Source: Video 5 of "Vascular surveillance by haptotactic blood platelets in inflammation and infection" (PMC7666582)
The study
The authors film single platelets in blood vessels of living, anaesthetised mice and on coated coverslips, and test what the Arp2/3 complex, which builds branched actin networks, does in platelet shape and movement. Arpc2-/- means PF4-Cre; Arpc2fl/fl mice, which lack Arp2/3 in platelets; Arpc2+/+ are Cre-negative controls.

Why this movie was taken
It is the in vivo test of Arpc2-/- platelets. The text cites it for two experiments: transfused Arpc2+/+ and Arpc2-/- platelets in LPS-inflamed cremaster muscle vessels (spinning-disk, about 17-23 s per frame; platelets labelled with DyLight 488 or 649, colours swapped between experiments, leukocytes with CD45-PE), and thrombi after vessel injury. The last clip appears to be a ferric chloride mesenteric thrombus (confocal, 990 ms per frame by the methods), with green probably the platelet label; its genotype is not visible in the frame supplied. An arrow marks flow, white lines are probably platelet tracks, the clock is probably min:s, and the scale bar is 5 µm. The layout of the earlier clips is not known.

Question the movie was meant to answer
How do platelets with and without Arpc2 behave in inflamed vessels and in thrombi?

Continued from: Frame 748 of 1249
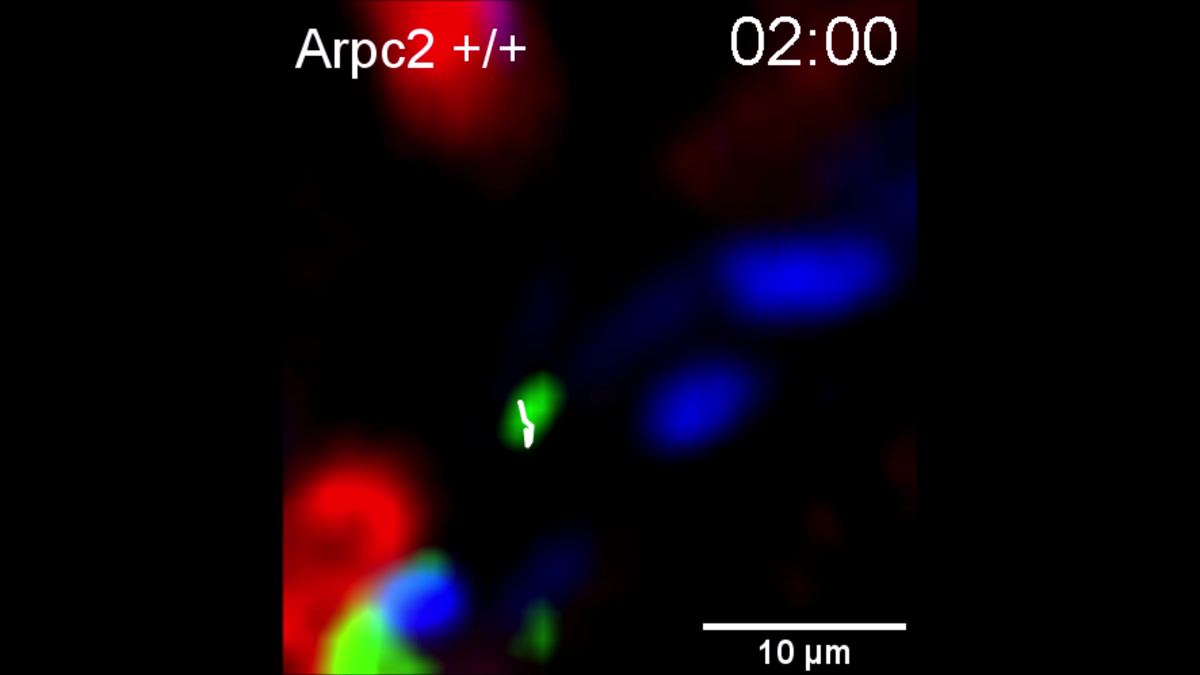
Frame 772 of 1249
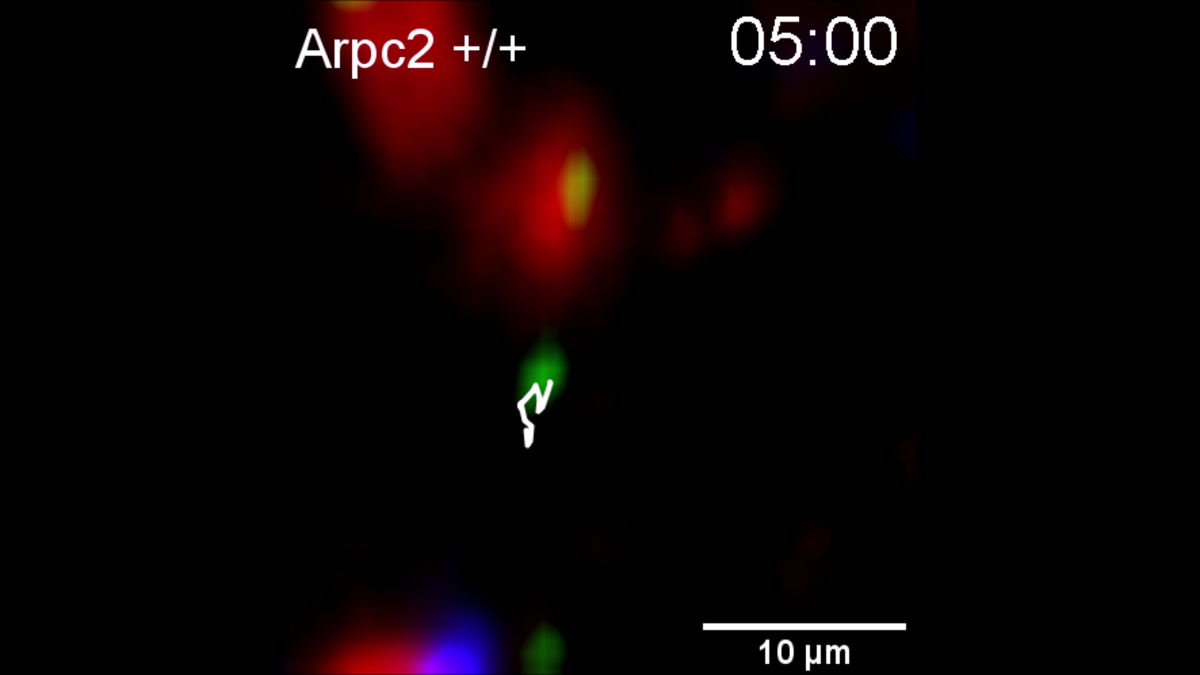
The Arpc2+/+ platelet still mostly holds its site, although it looks restless. It jumps about 3.5 µm between 2:20 and 3:00, falls back by 4:00, then advances again by 5:00. The marked mutant platelet lower in the same vessel swings the same way at the same moments, by about 2-2.5 µm in the first jump, so most of this is tissue motion. Relative to that anchored cell the control platelet shifts only about 1-2 µm in three minutes. By 5:00 its gap to the control platelet beyond it reaches about 14 µm, up from about 11, so a small advance of its own may be starting. Flow tugging on integrin bonds, weak contraction or early Arp2/3-driven protrusion could all do this; no lamellipodium is resolved.

The neighbouring leukocyte moves several micrometres away, probably crawling, while the marked platelet stays behind, so that leukocyte is not carrying it. At 4:00 a control-label strand about 8 µm long trails from its edge and is gone by 4:40, perhaps a flow-drawn tether or a passing platelet. Mutant-label bodies again come and go. A leukocyte overlapped by control label appears close to the marked platelet at 5:00 and might now influence its path.

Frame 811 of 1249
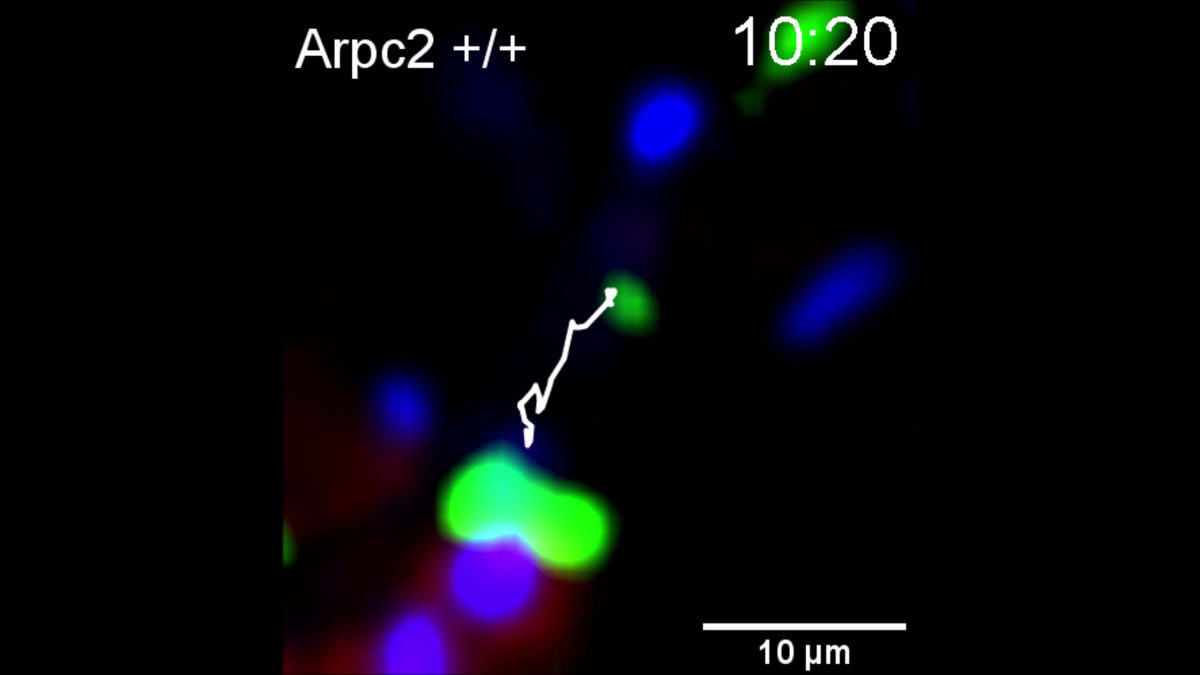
The Arpc2+/+ platelet now shows net travel of its own. It stays compact and ends about 8 µm from its start; measured against anchored platelets lower in the same vessel, about 5 µm of this is its own, whereas the marked Arpc2-/- platelet shifted only about 1 µm over a similar time. Most comes between 5:00 and 6:40, when the gap to a small CD45-positive spot ahead closes from about 10 to 6 µm. Before and after, the platelet largely holds. Its fall backs of about 2.5 µm at 6:00-6:40 and 8:00-8:20 are shared by that spot and are therefore probably tissue motion.

The advance, roughly 2-3 µm/min, runs opposite to the slow leukocytes, which makes passive slipping less likely and fits Arp2/3-driven protrusion, integrin attachment and myosin pulling. No lamellipodium is resolved, and a larger control-label body overlaps the platelet at 5:20, so a swap cannot be excluded. Leukocytes do not seem to carry it: the one beside it at 5:00 and a long one beneath it at 8:40 both leave while the platelet remains.

By 10:20, bright control-label bodies overlap mutant-label ones beside a leukocyte, perhaps a mixed platelet cluster.

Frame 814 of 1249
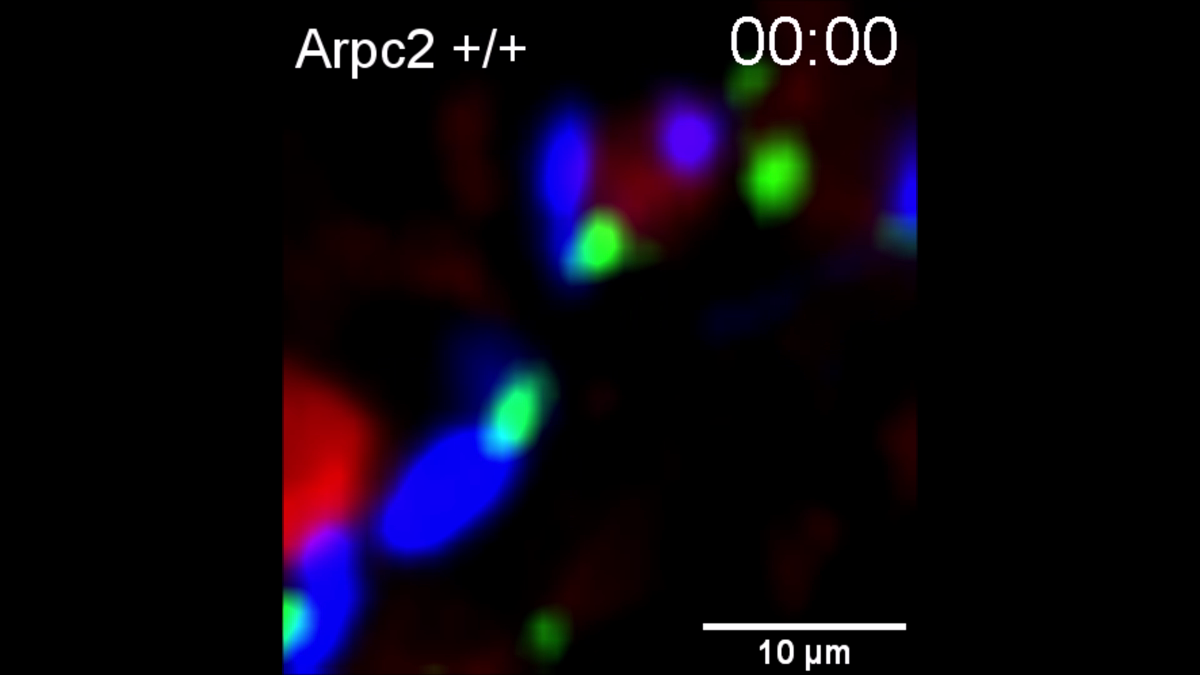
The inflamed vessel shows no new biology here: the clock returns from 10:20 to 00:00 with the cells in the opening Arpc2+/+ arrangement, so this is a replay. The bright control-mutant cluster and the marked platelet's forward position vanish through the reset, not through dispersal or retreat.

Seeing start and end together does sharpen the control result. The marked platelet begins beside the long mutant-label body and finishes about 8 µm away, some 5 µm of it beyond tissue motion, smaller, rounder and dimmer. That change could mean less spreading, but focus, bleaching or separation from an overlapping cell would look similar. Its end position lies close to where a control platelet sat before the clip, so it may be regaining a site it had been pushed from. The bright leukocyte near its start is absent by 10:20, and most other platelets have been replaced. Arp2/3-supported crawling on integrin bonds remains a reasonable explanation, but only one platelet per genotype is followed.

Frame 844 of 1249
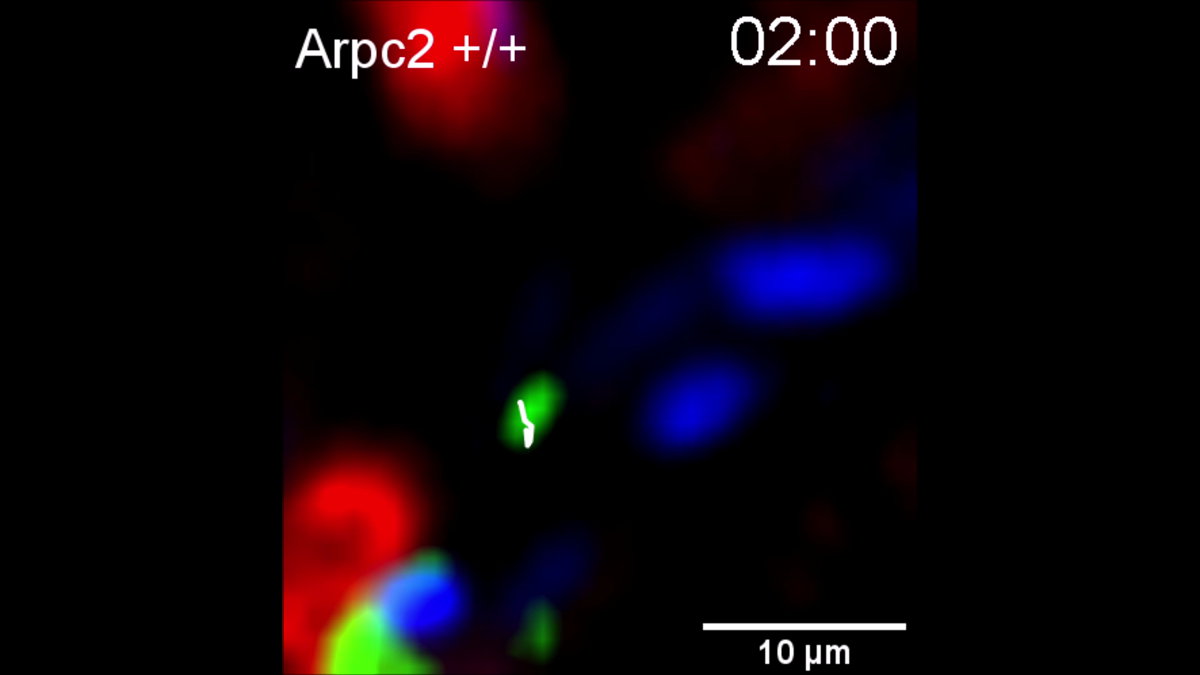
The Arpc2+/+ platelet is again holding on rather than migrating, and because these are the same two minutes replayed, they add detail but no independent evidence. It moves about 2.5 µm in the first 40 s, then drifts back to end under 1 µm from its start, so the net travel seen by 10:20 comes later. The dim control platelet beyond it shifts only about 0.5 µm, so tissue motion explains less of this excursion than I first suggested. Flow tugging on integrin bonds or weak contraction could supply the rest.

The CD45-bright leukocyte crawls about 3 µm away, leaving the platelet behind. From 1:00 control label sits at its advancing end, joined by clear mutant label by 1:40. In other inflamed venules neutrophils hold platelets at the trailing uropod, so this may instead be a leukocyte meeting platelets already on the wall. A second bright leukocyte, with mutant label at its edge, appears at 2:00.

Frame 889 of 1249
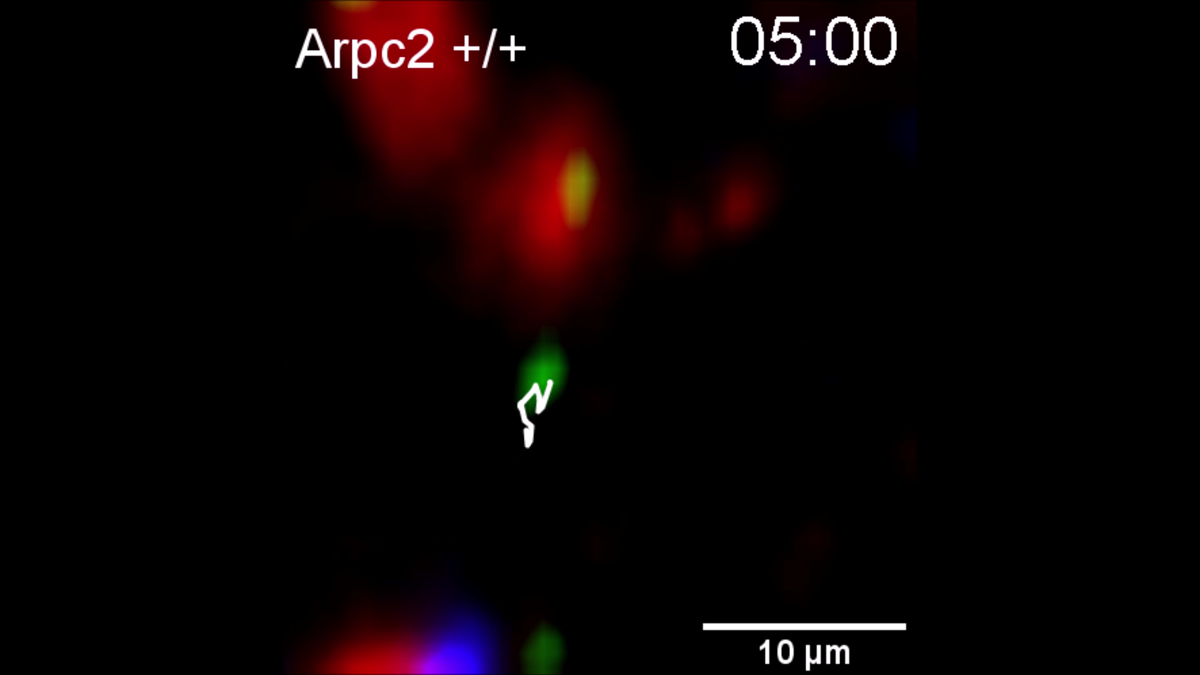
The Arpc2+/+ platelet keeps its grip through this stretch, a replay of earlier minutes, and at most begins to gain ground at its end. It backs up about 1.5 µm by 2:20, jumps 3.5 µm forward by 3:00, slides back until 4:20, then advances almost 4 µm by 5:00, netting about 2 µm. Much of this rhythm is shared by the marked mutant platelet lower in the vessel, so tissue motion is the main cause of the first jump and of part of the last one. The gap to the control platelet behind it stays at 10-12 µm until 4:20 and reaches about 14 µm only at 5:00, so a step of 1-2 µm may be the cell's own.

Arp2/3-driven protrusion with myosin pulling on integrin bonds is plausible for that step, but so is slipping and rebinding. The bright leukocyte crawls several micrometres the opposite way, so it is not towing the platelet. The control-label strand at its edge is gone within 20 s, and mutant label lies there at 4:20 and 5:00, supporting a docking site that does not require platelet Arp2/3.

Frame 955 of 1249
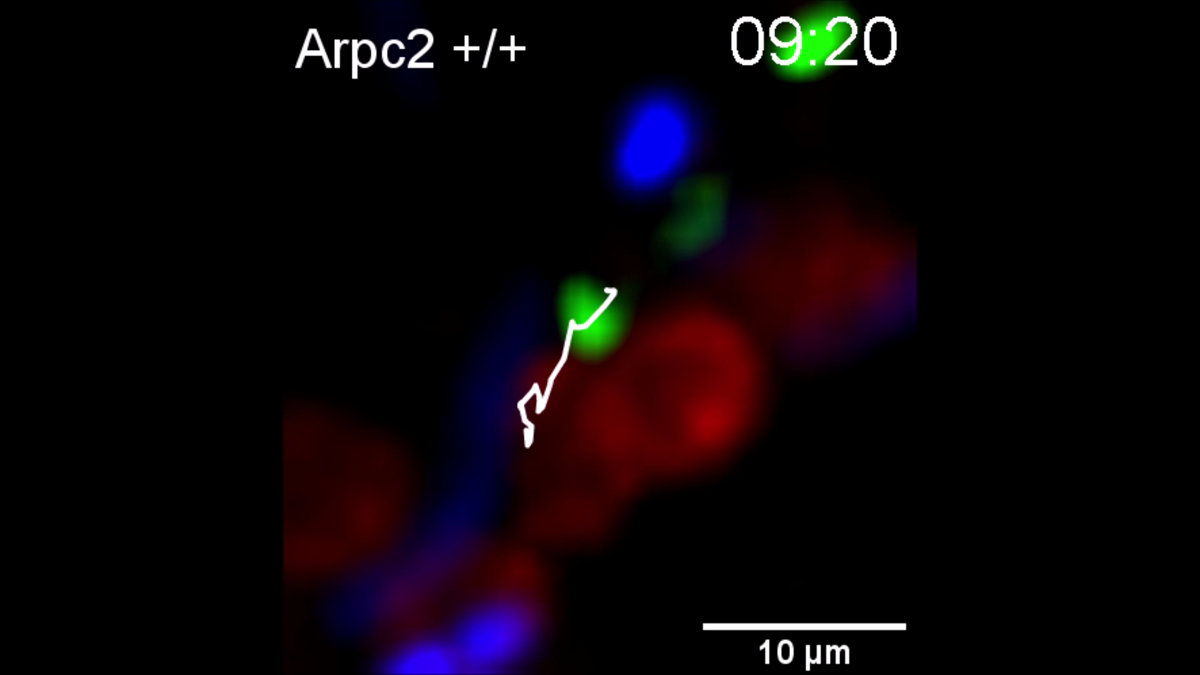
The Arpc2+/+ platelet makes most of its ground here, though this is still the replay. It advances about 6 µm between 5:00 and 8:00, roughly 2 µm/min, most of it before 6:40, and then holds. Until 7:00 the control platelet behind it barely moves and the gap widens from about 14 to 16-17 µm, while the gap to a small CD45-positive spot ahead shrinks from about 10 to 6 µm. This advance is therefore probably not tissue motion. The backward step of about 2.5 µm at 8:20 is different: the CD45-positive spot makes it too, so the vessel moved and the platelet did not let go.

Arp2/3-driven protrusion coupled to integrin grip could produce the advance. The path runs roughly parallel to elongated bodies and streaks that probably mark the flow axis, but opposite to the slow leukocytes, so passive slipping is less likely. At 5:20 a larger control-label body overlaps the platelet; by 5:40 the two are apart, which favours one persistent cell. The platelet is oval along its path at 8:00, without a resolved lamellipodium.

Leukocytes crowd beside it by 9:20 without dislodging it. It then looks larger and brighter, perhaps through refocusing or an overlapping platelet.

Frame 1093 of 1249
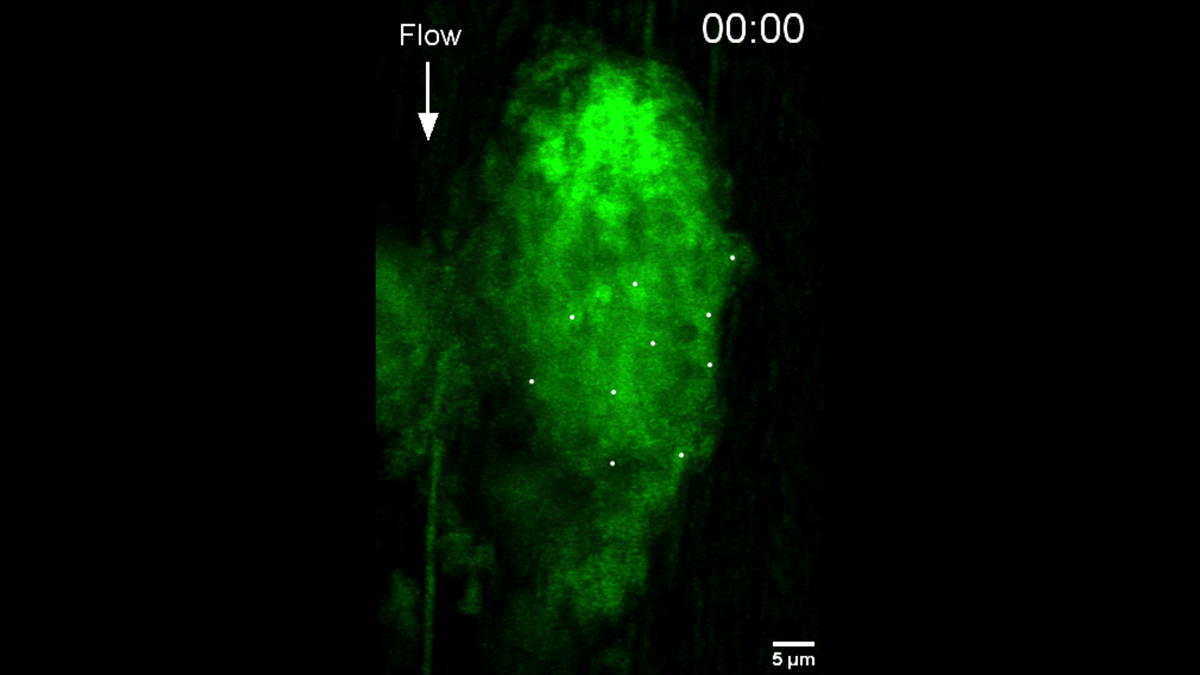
Platelets lacking Arp2/3 can evidently capture one another and build a thrombus against flow: in a mesenteric vessel of a PF4cre-Arpc2-/- mouse, CD42-labelled platelets already form a mass about 70 µm long and 25-30 µm wide at clock zero. The genotype is now stated, so nearly all these platelets should be mutant, without control neighbours. Capture probably relies on GPIb (CD42) binding von Willebrand factor, with GPIIb/IIIa and fibrinogen bridging platelets.

The mass has a bright upstream head and a looser, dimmer tail drawn out along the flow. The head may be packed more tightly, though antibody access or focus could also brighten it. A small dark gap near one flank may be a pore or a trapped unlabelled cell.

Ten marked points, all outside the bright head, have no tracks yet, so contraction is untested. Myosin-driven retraction should bring them closer together; drag would carry them downstream, and tissue motion would shift them all together.

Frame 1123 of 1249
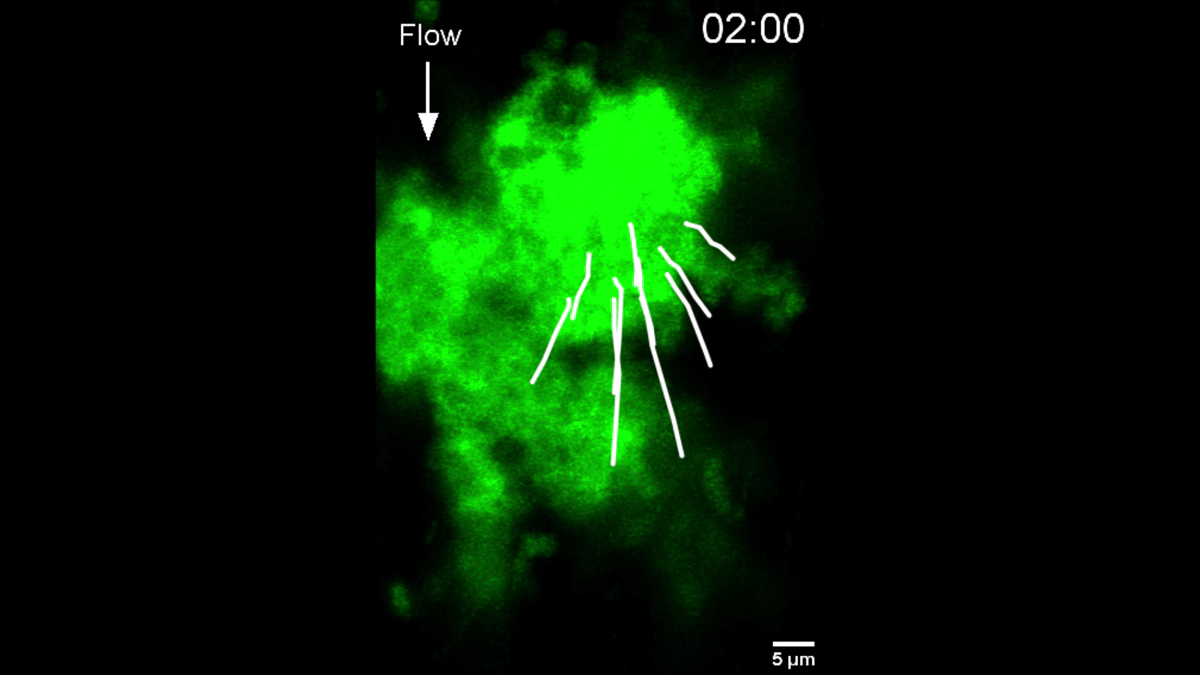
Platelets lacking Arp2/3 pull their thrombus inward against flow, as expected of myosin-driven clot retraction. All ten marked points travel upstream and converge on the bright head from both flanks: the nearest cover about 7 µm and the farthest about 20 µm in two minutes. Because the upstream edge shifts only about 2 µm, drag and uniform tissue motion are poor explanations. Near the head most of the travel falls in the first minute, while the farthest points keep coming. That gradient suits a contracting network, in which shortening adds up along its length. Probably myosin IIa tenses linear actin, and GPIIb/IIIa-fibrinogen bonds pass the pull between platelets.

The main body shortens from about 50 to 32 µm as its CD42 signal rises, consistent with packing, though added platelets or focus could contribute. A gap opens behind it, so the tail I counted in the 70 µm mass was not firmly joined. Meanwhile, a neighbouring platelet mass expands along the flank, probably by recruitment, and its downstream end draws back after 1:00. No control thrombus is shown yet.

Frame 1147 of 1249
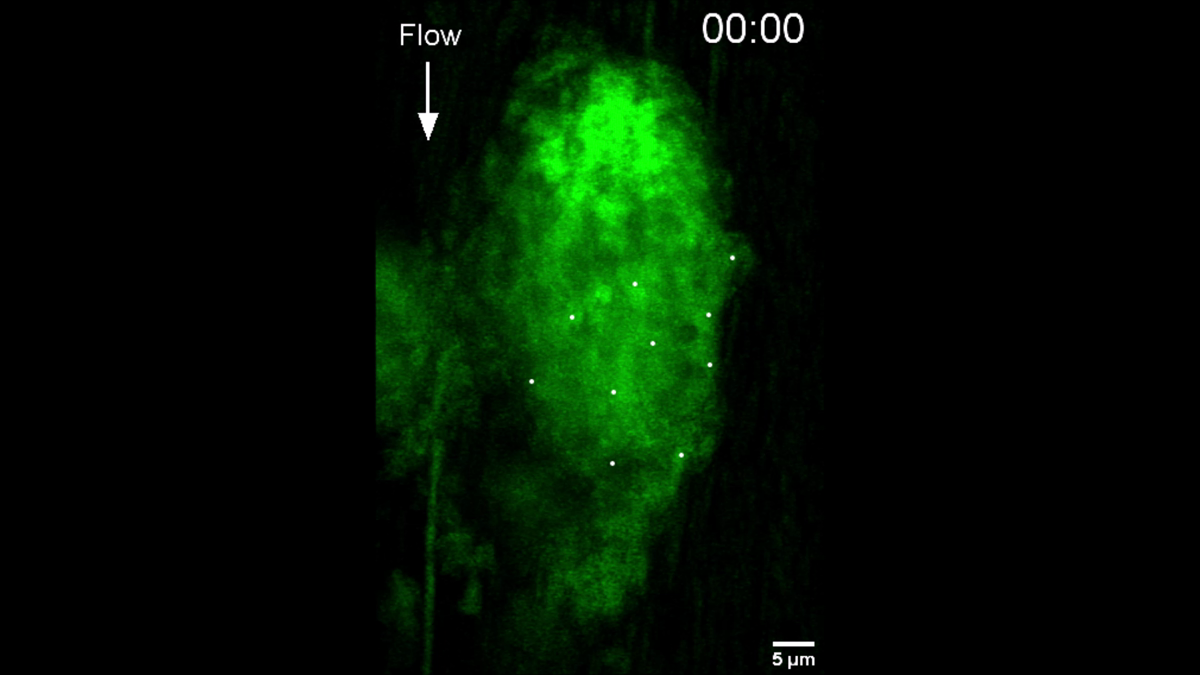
The Arp2/3-deficient thrombus has largely finished pulling in: after moving 7-20 µm in the first two minutes, the marked points gain only about 1 µm by 3:00, some sideways toward the midline. The contraction has probably met its limit, because tightly packed platelets resist further shortening and myosin tension is balanced by integrin-fibrinogen bonds. The mass keeps its size and high CD42 signal and does not slacken, so tension is probably held rather than released.

A platelet lobe protruding from the far flank shortens by roughly 4 µm between 2:30 and 3:00, its tip moving inward and slightly upstream, which suggests retraction more than shedding. Over the same half minute dim CD42 signal spreads downstream and the neighbouring mass's tail lengthens, suggesting renewed recruitment or embolised platelets, though a focus shift is possible. The gap behind the main mass persists.

The clock then resets to the loose opening thrombus and its ten points: a replay, not relaxation. Contraction clearly does not require Arpc2, but whether it is normal in strength or speed needs a control thrombus.

